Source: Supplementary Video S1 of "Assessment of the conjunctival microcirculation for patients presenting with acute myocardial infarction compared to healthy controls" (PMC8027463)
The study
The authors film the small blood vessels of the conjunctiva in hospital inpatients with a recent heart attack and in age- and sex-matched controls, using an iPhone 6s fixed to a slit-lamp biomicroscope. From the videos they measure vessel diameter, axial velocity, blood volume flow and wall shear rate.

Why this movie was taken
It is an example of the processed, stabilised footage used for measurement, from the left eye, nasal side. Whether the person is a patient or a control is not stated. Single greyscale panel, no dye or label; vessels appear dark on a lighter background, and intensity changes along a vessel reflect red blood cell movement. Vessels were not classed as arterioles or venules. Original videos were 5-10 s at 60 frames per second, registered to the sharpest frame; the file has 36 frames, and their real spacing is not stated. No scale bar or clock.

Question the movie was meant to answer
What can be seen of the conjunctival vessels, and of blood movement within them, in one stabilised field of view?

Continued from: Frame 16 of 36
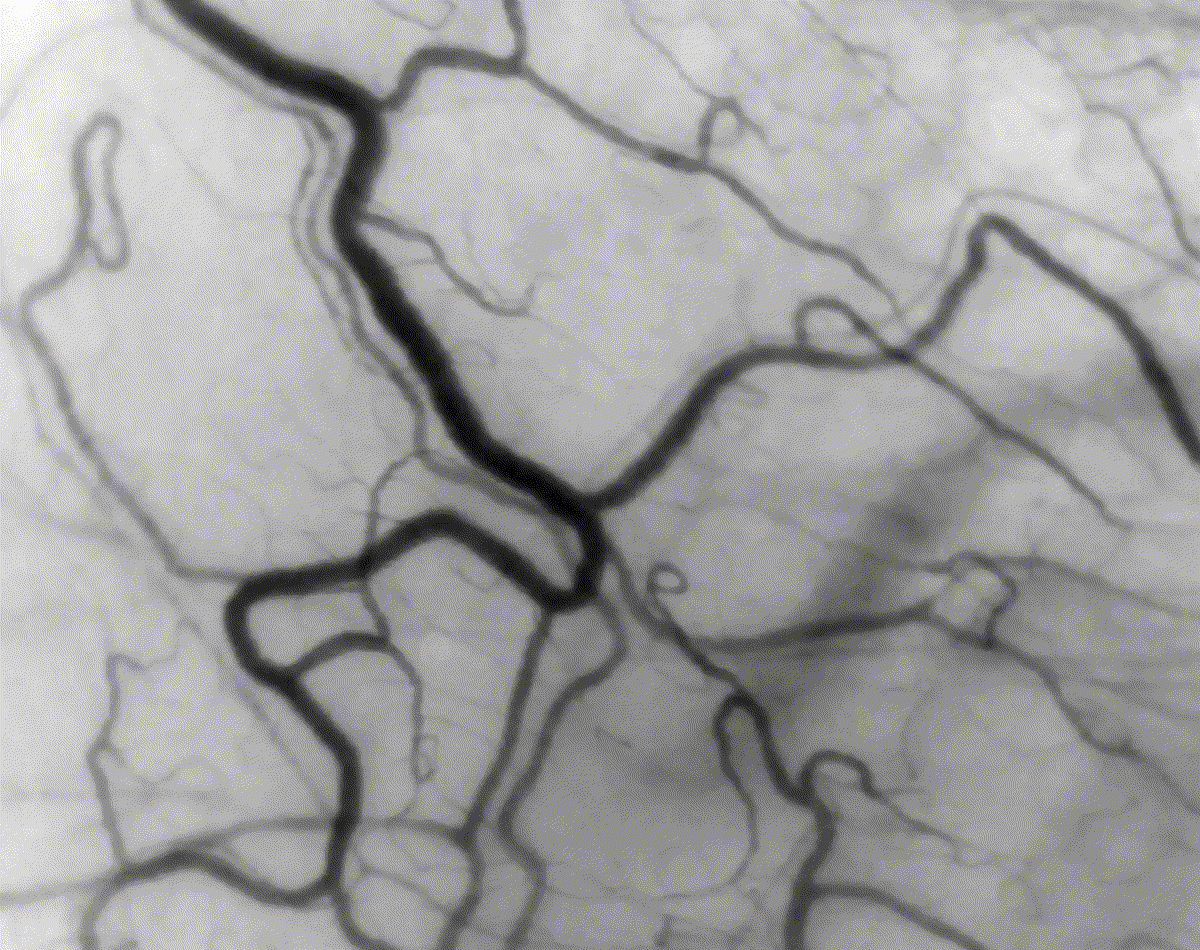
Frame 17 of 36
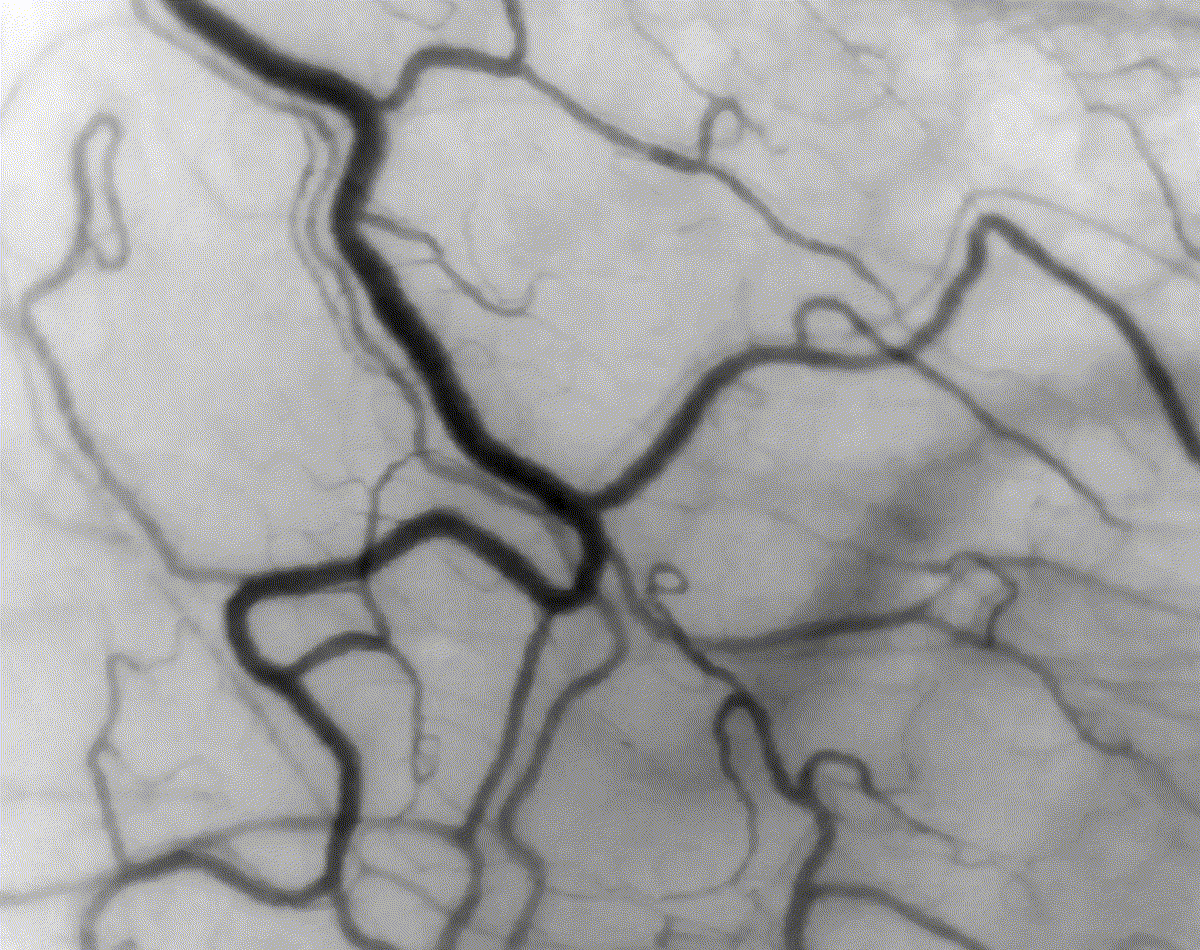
Blood follows the suggested route past the broad vessel. A thin vessel leaves one of the companions and carries its red cell pattern toward the broad vessel, then beyond the darker spot it continues in the same direction at a similar speed into a short, thicker branch. That branch moves its column into the broad vessel. The strand keeps its direction and pace across the spot, so it is probably crossing the broad vessel, and two stacked columns make the spot dark.

At the companion end, one incoming stream divides into this strand and a second one that continues up the companion. Dividing flow is what an arteriole does, and the broad vessel gathers flow as a venule does. The route is therefore probably a short arteriole-to-venule path, although an exchange segment hidden along it cannot be excluded. Calibres hold over this step. The tiny terminal loop below the broad vessel's lower bend looks slightly different in outline, but within the flicker.

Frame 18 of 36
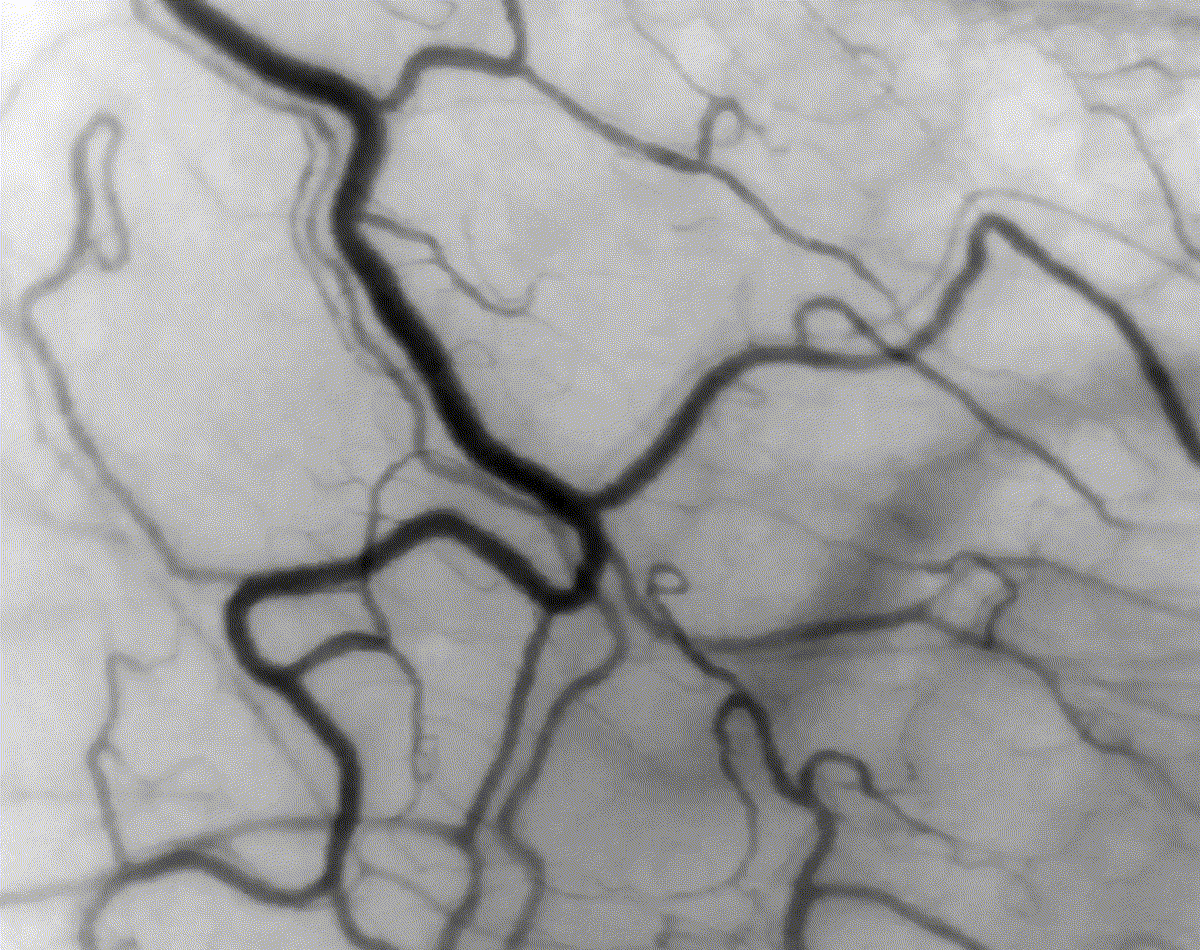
A run of red cells followed by a paler, probably plasma-rich gap is travelling down the long thin vessel that runs from the hairpin loop to the broad vessel. The darker stretch that gives way abruptly to a paler one in its upper half is part of this train. The whole pattern shifts by about a third of the vessel's width over this step, toward the broad vessel, as it has since the start. A vessel this narrow holds few cells across its width, so gaps show here that would be hidden in the trunk. The gap keeps its shape as it moves, which suggests that the cells ahead and behind travel at nearly the same speed.

The darker stretch of the upper side branch, by the small loop, blends slightly more evenly into its neighbours. Red cells are sliding through that vessel too, so changing packing can soften a fixed dark stretch without removing its cause. The dark spot where the thin strand crosses the broad vessel stays put, as stacked columns should.

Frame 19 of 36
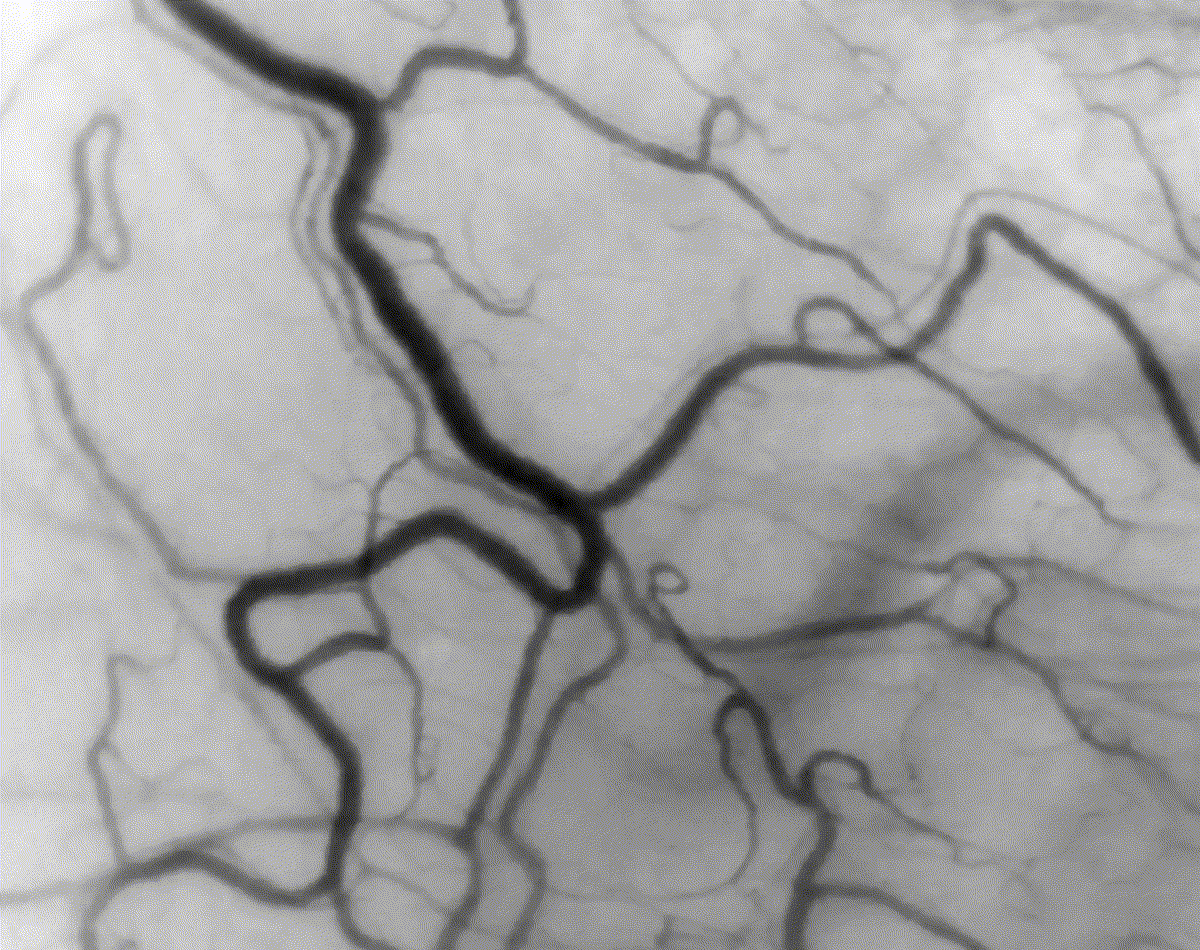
The pale gap and its neighbouring dark run move on again along the long thin vessel below the hairpin loop, by the same small step toward the broad vessel. That confirms travelling blood rather than flicker. Calibres and filling are unchanged elsewhere.

The route past the broad vessel can now be read more fully. Blood comes down the thin strand into the short branch where the red cell column abruptly thickens. A second fine vessel brings blood up into the same point from below, and the short branch empties into the broad vessel. Two inflows and one outflow make the short branch a small collecting venule rather than a feeder. Its column moves slightly more slowly than that of the thin strand, as expected when blood enters a wider channel. The steady darkness of the branch hides this in single frames, because a continuously replenished column looks the same whether it flows or not.

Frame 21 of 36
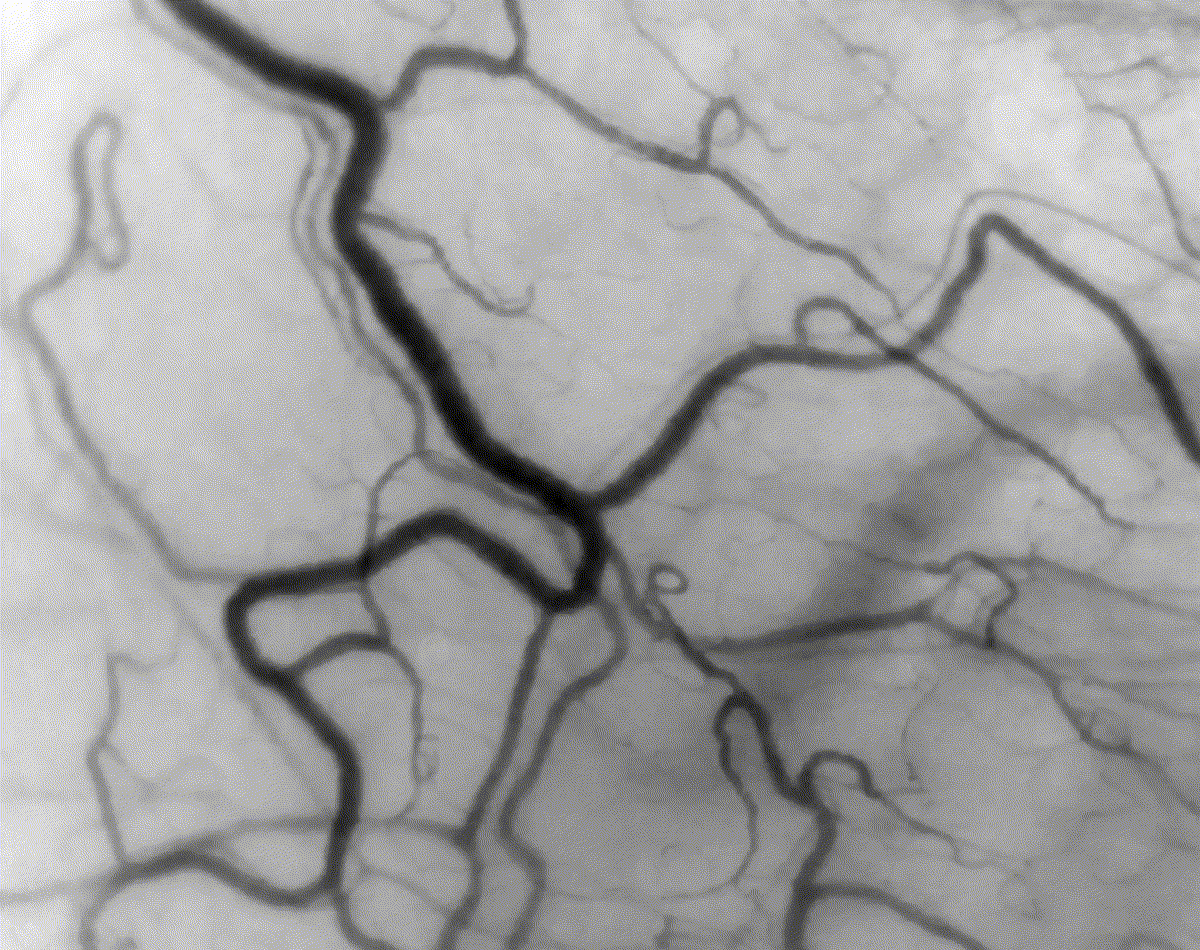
Blood keeps draining into the broad vessel, with calibres and filling unchanged. The long thin vessel, the upper side branch and the short side branch all move their columns inward at their established pace. The finest vessels, including the faint curls beside the broad vessel and below the right-hand branch and the small tangle on the lower right vessel, become sharper together, again fitting focus rather than capillaries filling with cells.

Many of these curls seem to end blindly. Capillaries normally continue into other vessels, so they probably dive out of focus or carry too few red cells to absorb much light. The curled loop beside the broad vessel is not a dead end: its blood travels around the loop and down its stem toward the lower right vessel. Fairly large areas between vessels remain pale, suggesting a sparse visible capillary supply, though unseen capillaries may cross them. In the open eye, the conjunctival surface can also take up oxygen from air through the tear film, so sparse capillaries need not mean poor oxygenation.

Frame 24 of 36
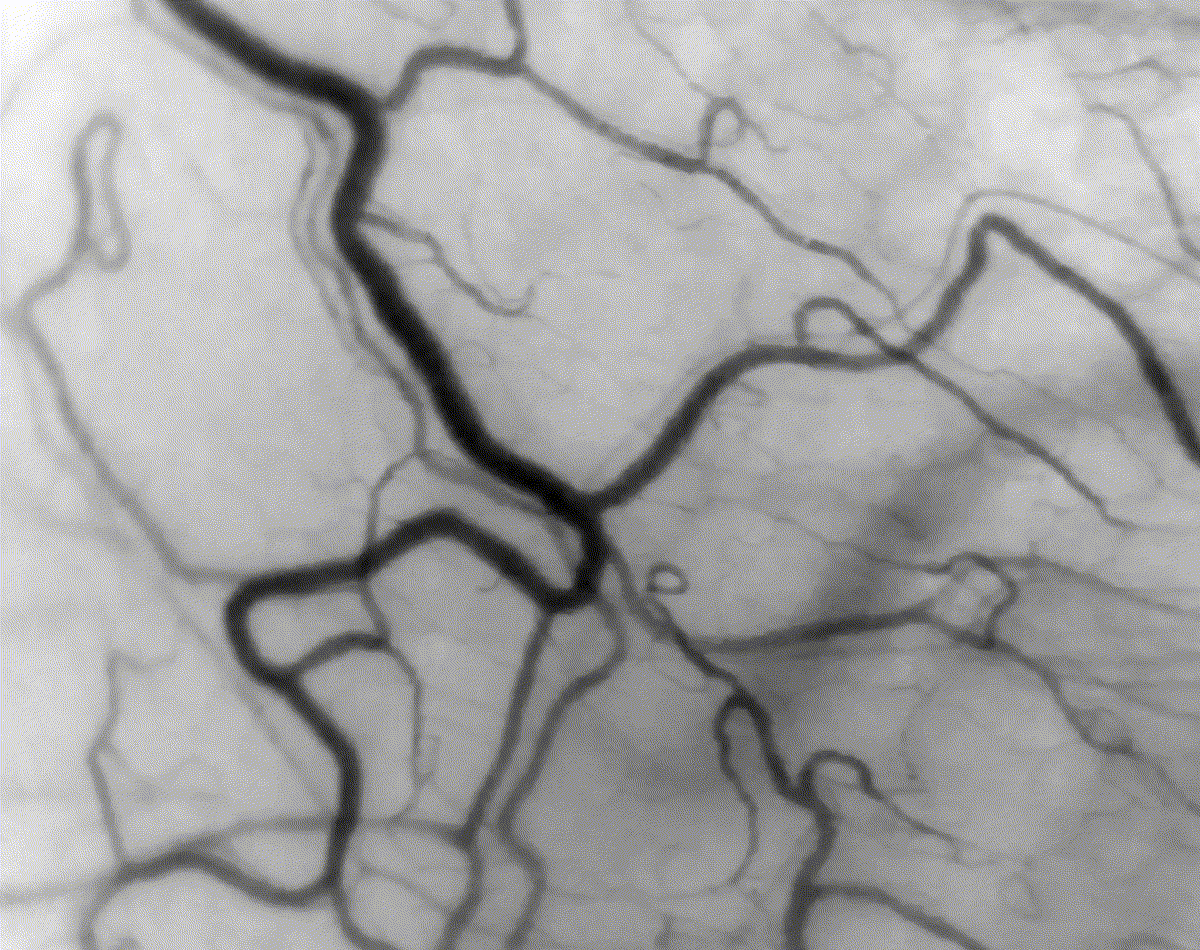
Blood in the lower right network gathers at the fine-vessel polygon. A stream from farther out along the branch and another down the polygon's outer side both move toward its lower corner, and the branch carries blood on toward the broad vessel faster than either. Two inflows feeding one quicker outflow suggest that the dark corner is a true junction, although stacked columns may still darken it. At least part of the polygon is therefore probably a connected loop.

Calibres and filling hold. A tiny pale break in the upper side branch, between the small loop and the right-hand branch, has become distinct. A plasma gap or a white blood cell, which has no haemoglobin, would let light through like this. But the break stays where it is while the red cell pattern around it slides slowly toward the broad vessel, so a fixed cause, such as a kink or a surface glint, is likelier. The outer limb of the right-hand branch keeps a darker stretch in roughly the same place, where depth or overlap is likely, while its blood moves through toward the sharp bend.

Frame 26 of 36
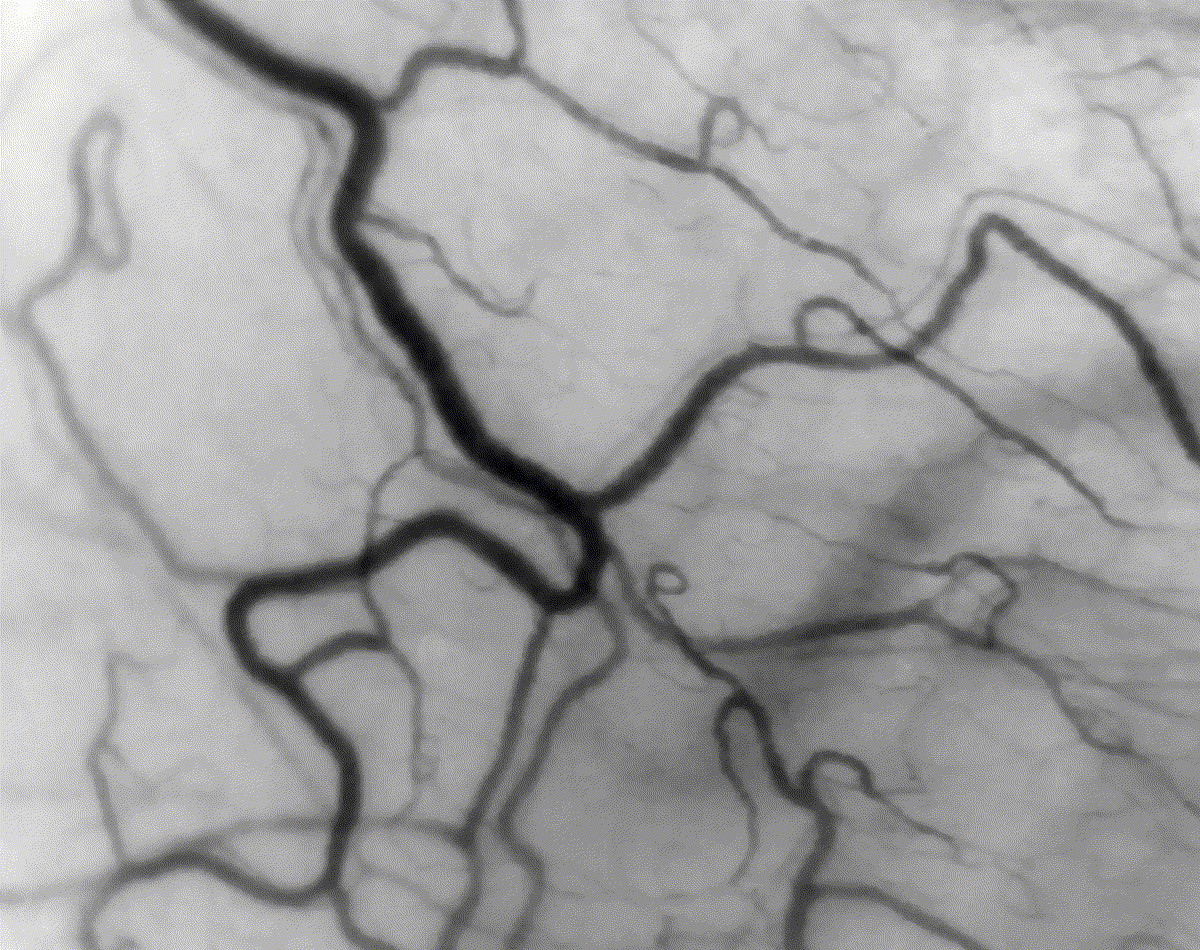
The tiny pale break in the upper side branch is fixed, because the red cell pattern on either side of it keeps sliding toward the broad vessel while the break stays almost in place. A plasma gap or a white cell carried by the blood would have moved with that pattern. A kink, a small change in depth or a glint from the wet surface is likelier. A white cell held against the wall could also stay put, but nothing here identifies one.

The network otherwise keeps its calibre and its directions of flow. Blood in the right-hand branch runs inward from its outer limb, around the sharp bend, to the broad vessel, so this whole branch is probably a venule. The fine-vessel polygon keeps its dark lower corner, and faint strands still cross its interior. These may be capillaries with few red cells, making it a small mesh rather than a single ring, but flow in the strands themselves is too faint to follow.

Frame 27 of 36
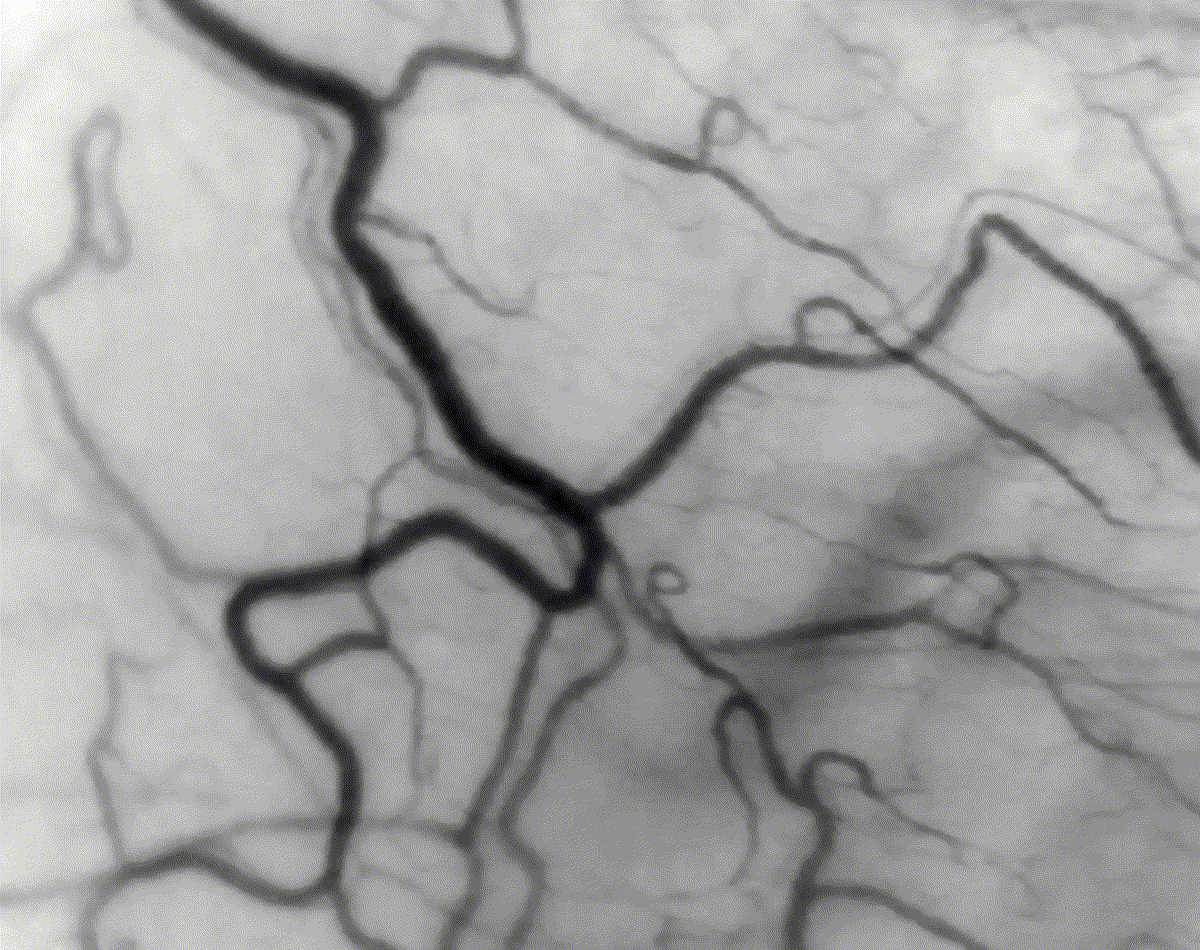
A broad darker patch of blood is travelling along the outer limb of the right-hand branch toward its sharp bend. It is superimposed on the darker stretch that stays put where the limb passes over a diffuse dark band. Both causes are therefore at work: if the band is a deeper episcleral vessel, as suggested earlier, its blood adds a fixed absorption, while unevenly packed red cells slide through the column above. The patch moves inward, as the rest of this branch does, by a little more than half the branch's width in this step.

Calibres and filling are unchanged. The tiny pale break in the upper side branch is less distinct, just as the strands inside the fine-vessel polygon and the small tangle on the lower right vessel soften. Since the break has not moved with the blood, a slight loss of focus is the simpler reading. The vessel leading to the polygon is also darkest near a diffuse band, which fits overlap, although its blood is moving toward the broad vessel as well.

